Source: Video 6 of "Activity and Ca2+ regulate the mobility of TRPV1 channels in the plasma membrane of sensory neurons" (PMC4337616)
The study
TRPV1 is a calcium-permeable channel of sensory neurons that is opened by capsaicin. The authors use optical recording of calcium entry, and fluorescent tags on the channel, to study the activity and movement of single channels in the plasma membrane of mouse dorsal root ganglion neurons and cell lines.

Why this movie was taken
To examine whether HEK293T/17 cells are suitable for such measurements. A cell transiently transfected with TRPV1-GFP at low density is filmed by TIRF microscopy (about 100 nm next to the coverslip), with 100 nM capsaicin added. In sparklet experiments the cell is held by whole-cell patch clamp at -40 mV and filled through the pipette with a green calcium dye (Fluo-4 or Fluo-5F; which one is not stated for this movie) and the chelator EGTA. GFP (channel position) and dye (calcium) share one greyscale view. A 'sparklet' is a local calcium fluorescence signal from an open channel. Single panel; printed clock from 0.00 to 21.15 s; text labels on the frames are the authors'. Scale bar 5 µm.

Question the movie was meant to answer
What fluorescence signals appear in the cell footprint during capsaicin treatment, where, and how do they behave over time?

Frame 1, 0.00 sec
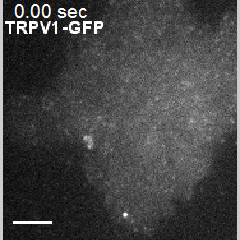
The system is the adherent underside of a HEK293T/17 cell, a line with little or no TRPV1 of its own, so the channels under study should come from the transfected TRPV1-GFP. TRPV1 assembles as a tetramer. When capsaicin binds within the membrane, the pore opens, and at -40 mV calcium runs down its steep gradient into the cytosol. EGTA should capture ions that diffuse away, so dye would light up mainly close to an open pore, giving a sparklet. The experiment asks whether capsaicin produces such local signals at the channels, or whether this cell also makes calcium signals of its own, for example from its internal stores.

At present the cell looks quiet, though one frame cannot show dynamics. A dim, uneven haze fills the footprint, probably resting dye plus out-of-focus GFP, and no broad calcium rise stands out. Faint puncta scattered across it could be TRPV1-GFP channels, but many barely exceed the noise. A compact bright spot near the cell's narrow tip and an irregular cluster at its margin are too bright to assume single channels; they may be aggregates, TRPV1-loaded vesicles or autofluorescent material. Since GFP and dye share one view, only their behaviour over time can separate channel position from calcium.

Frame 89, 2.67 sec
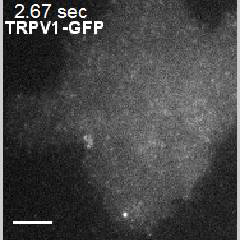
The cell is mostly at rest over these 2.7 s, but it already makes a first sparklet-like signal. At the far margin of the broad end, opposite the narrow tip, a patch roughly 1 µm across flares at 0.9-1.0 s, collapses within about 60 ms, and flickers weakly near 1.3 s. That speed fits a calcium pore opening and closing, though one strong event cannot show which channel. The footprint as a whole brightens by only about 5%, which could be slowly rising calcium or dye still loading. The on-screen label names only TRPV1-GFP, so most TRPV1 pores may not yet be activated.

The TRPV1-GFP is probably carried by the many faint puncta, and dozens of these keep their identity for half a second or longer. Most of the ones that can be followed shift only about 0.2 µm, and a few cover 0.5-0.8 µm; faster channels would escape notice. Many channels here therefore seem confined.

The compact spot near the tip and the cluster at the margin do not move either. Because many puncta also barely move, it is their brightness rather than their immobility that suggests aggregates or trapped material. Neither flickers, as a gating channel's calcium signal should.

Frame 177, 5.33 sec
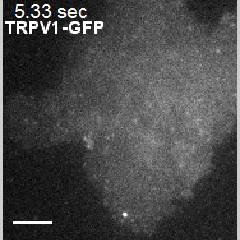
The cell's far-margin source opens again in short bursts, and two other stretches of edge join it. The far patch is bright at 3.15-3.33 s, off for about a second, bright at 4.5 s, off again, then bright at 4.9-5.0 s before fading. A second margin site, between the broad side and the side lobe, flashes weakly near 2.9, 3.6 and 4.0 s. At the narrow tip a glow about 2 µm wide appears for roughly 0.1 s at 5.2 s, about 3 µm from the compact spot.

Repeated use of fixed places, with bursts that start and stop within about 60 ms, fits calcium entering through intermittently open channels. In other work, store-release puffs in HEK cells last only about 30 ms at half height (PMC6127726), so puffs alone would not easily explain bursts several times longer. A thin edge dipping into the TIRF layer could still look similar. No stable TRPV1-GFP spot stands out at the far site between bursts, so TRPV1 need not be the source.

The sharp signals stay local, as EGTA would favour, while the whole footprint has crept up by about 15% since the start. The compact spot and marginal cluster remain fixed; the cluster has begun to fade, as bleaching GFP would.

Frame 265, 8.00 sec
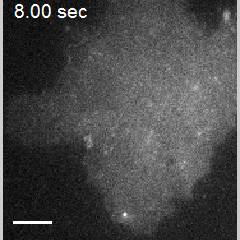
The far-margin source keeps gating and reaches its longest open spell so far. It makes brief bursts near 5.9, 6.3, 6.6 and 6.9 s, closes between them, then stays on from about 7.2 s through 8.00 s. Reuse of one site, with spells from about 0.1 s to nearly a second, strengthens the case for a fixed channel or small group of channels. EGTA would help keep the signal local. A thin edge repeatedly settling onto the glass remains possible.

The tip also becomes more active. Faint flashes at about 6.0 and 7.0 s are followed by a brightening near 7.5 s and by a diffuse glow about 2 µm wide around the immobile compact spot at 8.00 s. This may be calcium reaching dye near a source, with the compact spot itself unchanged, but it is faint. The weaker margin site beside the side lobe flickers again at 5.9-6.5 s.

None of these sites proves TRPV1 opening. The footprint as a whole is about 25% brighter than at the start, still a slow, even climb with no global surge. The TRPV1-GFP label has gone, perhaps marking a new experimental phase.

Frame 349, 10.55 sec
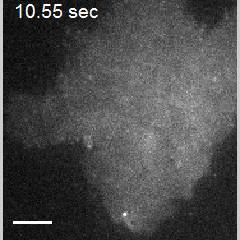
The cell now has two intermittently active edge regions, each confined as expected if EGTA captures calcium near its sources. At the far margin the long opening ends abruptly at about 8.2 s. The source is off until 8.6 s, reopens briefly at 8.7-8.9 s, flickers between 9.2 and 9.6 s, is on again at 10.1-10.4 s, and is off by 10.55 s. Such abrupt reuse of one place favours a gating channel or small cluster, although a protrusion touching down is still possible.

The tip's glow flickers on both sides of the compact spot. It is strongest on one flank near 9.1 s, then peaks near 10.2 s along the cell edge about 2 µm beyond the spot, before partly fading. The spot does not move, so my earlier suggestion of a single source centred on it looks less likely.

Neither region shows a resolvable TRPV1-GFP particle at its centre. Endogenous channels are therefore plausible: HEK293T cells have functional Piezo1 of their own (PMC10741634). IP3-receptor puffs fit less well, because they are very infrequent in unstimulated HEK cells (PMC5702060). TRPV1 remains possible, and without a capsaicin marker neither signal can be tied to the drug. The even rise of the footprint continues, now about 30% above the start.

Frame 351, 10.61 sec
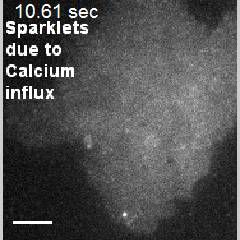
The cell did not visibly change its calcium state in these 60 ms. The far-margin source is still off, the tip keeps only a faint glow beyond its fixed bright spot, and the rest of the footprint shows no broad rise. Small differences between the two views do not exceed noise. Because calcium near a pore builds up within milliseconds, a strong opening could have appeared even in so short a step, so both edge sources are probably closed or only weakly active.

What is new is the authors' label, which attributes sparklets to calcium influx. That favours channels in the plasma membrane over release from internal stores or a protrusion touching the glass, although this pair of frames does not test it. The label does not name TRPV1 as the pathway. With no resolvable TRPV1-GFP particle at either active site, an endogenous calcium-permeable channel remains as plausible as TRPV1.

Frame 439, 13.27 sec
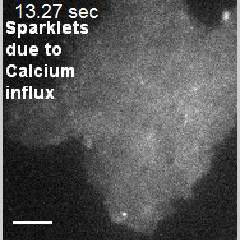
The cell recruits more calcium sources while its whole footprint begins to brighten faster. The far-margin source gates at the same place: weak near 11.1 s, off until about 11.8 s, clearly on at 12.0-12.5 s, closed around 13.0 s and on again at 13.27 s. Each closure removes the local patch within a fraction of a second, as expected when a pore shuts and EGTA and diffusion clear the calcium.

Two new behaviours join it. On one flank of the compact spot at the tip, the glow stops flickering and stays lit from about 12.6 s, which suggests longer or overlapping openings there. The lower edge of the side lobe lights up for the first time, faintly, from about 12.7 s. The margin between side lobe and broad side also flickers repeatedly.

From about 12 s the footprint's even rise speeds up, from some 3% to 7% of its starting brightness per second, so calcium may now be accumulating beyond its entry sites.

On the broad side, one small punctum has been present since the start of the movie and has stayed within about 0.8 µm. Its compactness, lack of halo and slow wandering fit a TRPV1-GFP particle in confined motion. No sparklet develops there, so this visible punctum and calcium entry remain separate.

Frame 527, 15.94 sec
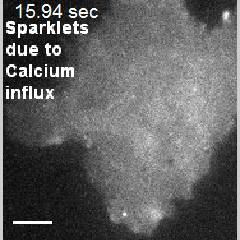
The cell now has several active edge regions and its first clear sparklet well inside the footprint, so calcium entry seems to involve many sites rather than one unusual channel. The far-margin source stays on from about 13.7 s, its longest run so far. A channel in a long-open state, or several channels with overlapping openings, would explain this. The side lobe's edge near the marginal cluster flashes repeatedly and then stays lit from about 14.5 s. A neighbouring stretch of margin, 3-4 µm from the far source, brightens from about 15.4 s.

On the broad side, an interior patch about 1.5-2 µm wide switches on at about 14.1 s, stays roughly 20% above its surroundings, and switches off at 15.8 s. No TRPV1-GFP punctum stood out there beforehand. Its abrupt onset and end match the edge signals, so active sites are not restricted to the edge.

At the tip, the flank beside the compact spot stays lit, and by 15.94 s a patch over 2 µm wide appears about 4 µm from the spot, favouring another channel opening nearby. Without resolvable puncta at these sites, endogenous channels and TRPV1 too dim to see both remain possible. The whole footprint has reached about 1.8 times its starting signal, so calcium from these sources, or from others out of view, is probably accumulating.

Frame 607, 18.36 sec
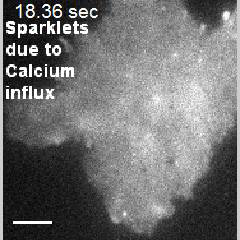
The cell's calcium signal is no longer confined to its local sites: the whole footprint now stands at about 2.2 times its starting signal. The broad side looks brightest, but it was brightest from the outset, and most of the cell body has risen by nearly the same factor. That fits calcium mixing through the cytosol and being seen through an unevenly close membrane. Calcium entering at several sites may now outpace its capture by EGTA, which binds slowly. Release from internal stores could contribute, while steady dye loading would not explain the acceleration.

Two regions exceed this common rise, the side lobe at about 3.3 times and the tip patch at about 3.7 times, as expected from local influx into thin parts of the cell. The far-margin source is on in every sampled view, and the adjacent edge brightens from about 17 s. The tip's patch persists, its peak shifting by less than a micrometre.

The interior sparklet keeps gating at one place: it reopens briefly at 16.2 s, is on at 16.5-17.0 s, off at about 17.2 s, and on again from 17.5 s through 18.36 s. The long-lived punctum on the broad side has sunk into the rising background. Their separation still gives no evidence that TRPV1 carries the calcium.

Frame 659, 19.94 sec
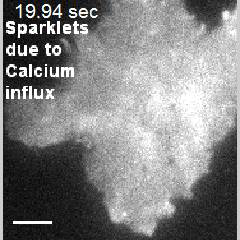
The cell's footprint-wide calcium rise, already under way, keeps accelerating. Over 1.6 s the signal climbs from about 2.2 to 2.7 times its starting level while the area outside the cell stays dark. The rise follows a smooth, steepening curve without a sudden onset. Dye loading through the pipette usually takes minutes and should not accelerate like this, and membrane settling would probably be more local, so both look unlikely as the main cause.

The broad side seems to develop a hot region, but this is mainly where a proportional rise in an initially brighter area first reaches the top of the display, from about 19.4 s. Separate parts of the cell body have all risen about 2.5-fold, so there is no sign of a calcium focus there. An evenly spread rise fits summed influx mixing through the cytosol, or widespread store release; EGTA is probably being outpaced either way.

The side lobe has risen most in proportion, over fourfold. It may be thin, so that entering calcium has little volume to fill. At the tip the strongest patch now sits about a micrometre further out along the edge, and the compact spot loses contrast without moving. The interior sparklet blends into the rising background, so a rise this widespread cannot be assigned to TRPV1-GFP.

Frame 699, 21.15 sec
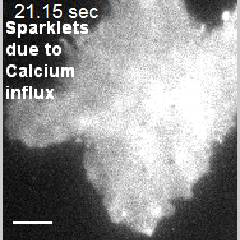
The cell's calcium rise keeps growing to the end of the record, so entry or release still exceeds what EGTA and the cell's pumps remove. The footprint has reached at least three times its starting signal. The saturated area on the broad side spreads to roughly 9 by 10 µm, but it shows where the display is full, not where calcium starts. The unsaturated cell body has risen about threefold, and the dimmer side lobe nearly sixfold. Calcium is therefore high throughout, with the largest relative change in the lobe. Summed influx, store release and a membrane leak all remain possible; the authors' influx label does not settle this.

The tip still shows local gating. Its outer-edge patch fades by 20.55 s, while a focus about 1.5 µm inward brightens and is strong by 21 s, within a fraction of a micrometre of the tip patch seen at 16-18 s. Separate fixed sources switching on and off explain this better than one drifting channel. The compact spot stays fixed beside them.

Across the movie, calcium signals recur where no TRPV1-GFP punctum is resolved, then swamp the puncta. Whether the source is endogenous channels or dim TRPV1, calcium and channel position become hard to relate in this cell. Capsaicin dependence remains untested here.

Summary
TRPV1-GFP marks channel position, while the dye reports calcium entering the clamped cell and EGTA should keep each signal local. Scattered puncta, probably TRPV1-GFP, are visible from the start, and many of those that can be followed move only about 0.2 µm. From 0.9 s a source at the far margin switches on and off at one place, in spells from about 0.1 s to about a second, then stays on from 13.7 s. Tip flashes begin at 5.2 s, and side-lobe flashes at about 12.7 s. An interior sparklet gates from 14.1 s. Such abrupt, repeated signals fit fixed channels or small channel groups. Meanwhile the whole footprint brightens by about 30% over 10 s, then accelerates from about 12 s to at least three times its starting signal. The cell body rises almost in proportion everywhere, and the side lobe rises most. Calcium supply had probably outpaced EGTA and the pumps, through summed influx, store release, a leak or some combination.

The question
The movie answers this largely. It shows faint puncta and bright fixed objects (0.00 s), recurrent sparklet-like signals, first at the cell edge (8.00 s, with closure at the far margin by 10.61 s) and later also inside the footprint (18.36 s), and a footprint-wide rise that hides both (21.15 s). No resolvable TRPV1-GFP punctum marks the main active sites, and one punctum followed for about 15 s develops no sparklet. Endogenous calcium activity is therefore a real suspect. TRPV1 is not excluded: another TRPV1-GFP movie of this study, in which the authors attribute the signals to capsaicin-opened channels, also shows edge sparklets and an even, accelerating rise. Capsaicin dependence is untested here because no drug-onset mark or untransfected control is shown.

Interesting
1. The early calcium sources favour the edge and tip. Channels there could respond to traction or adhesion; in other cells Piezo1 flickers are commoner at the periphery (PMC6685976), and HEK293T cells have Piezo1. I am sure of the location, though thin edges also make signals easier to see, and unsure of the cause. Piezo1-knockout HEK cells, GsMTx4 and untransfected controls would test it.

2. Many local signals last far longer than the roughly 30 ms puffs of HEK cells (PMC6127726), so plasma-membrane channels are the better guess for them. The later rise is even across the cell body, which points to mixing rather than one interior focus; its origin is a guess. Removing external calcium, blocking IP3 receptors or emptying stores, while recording current, would separate the sources.

3. The marginal cluster loses nearly half its contrast by 10.61 s, whereas the compact spot loses about a fifth. The cluster may hold bleaching GFP, and the spot a denser or different material. I am moderately sure, because the rising background also lowers contrast. Spectral imaging and bleaching curves without dye would test this.

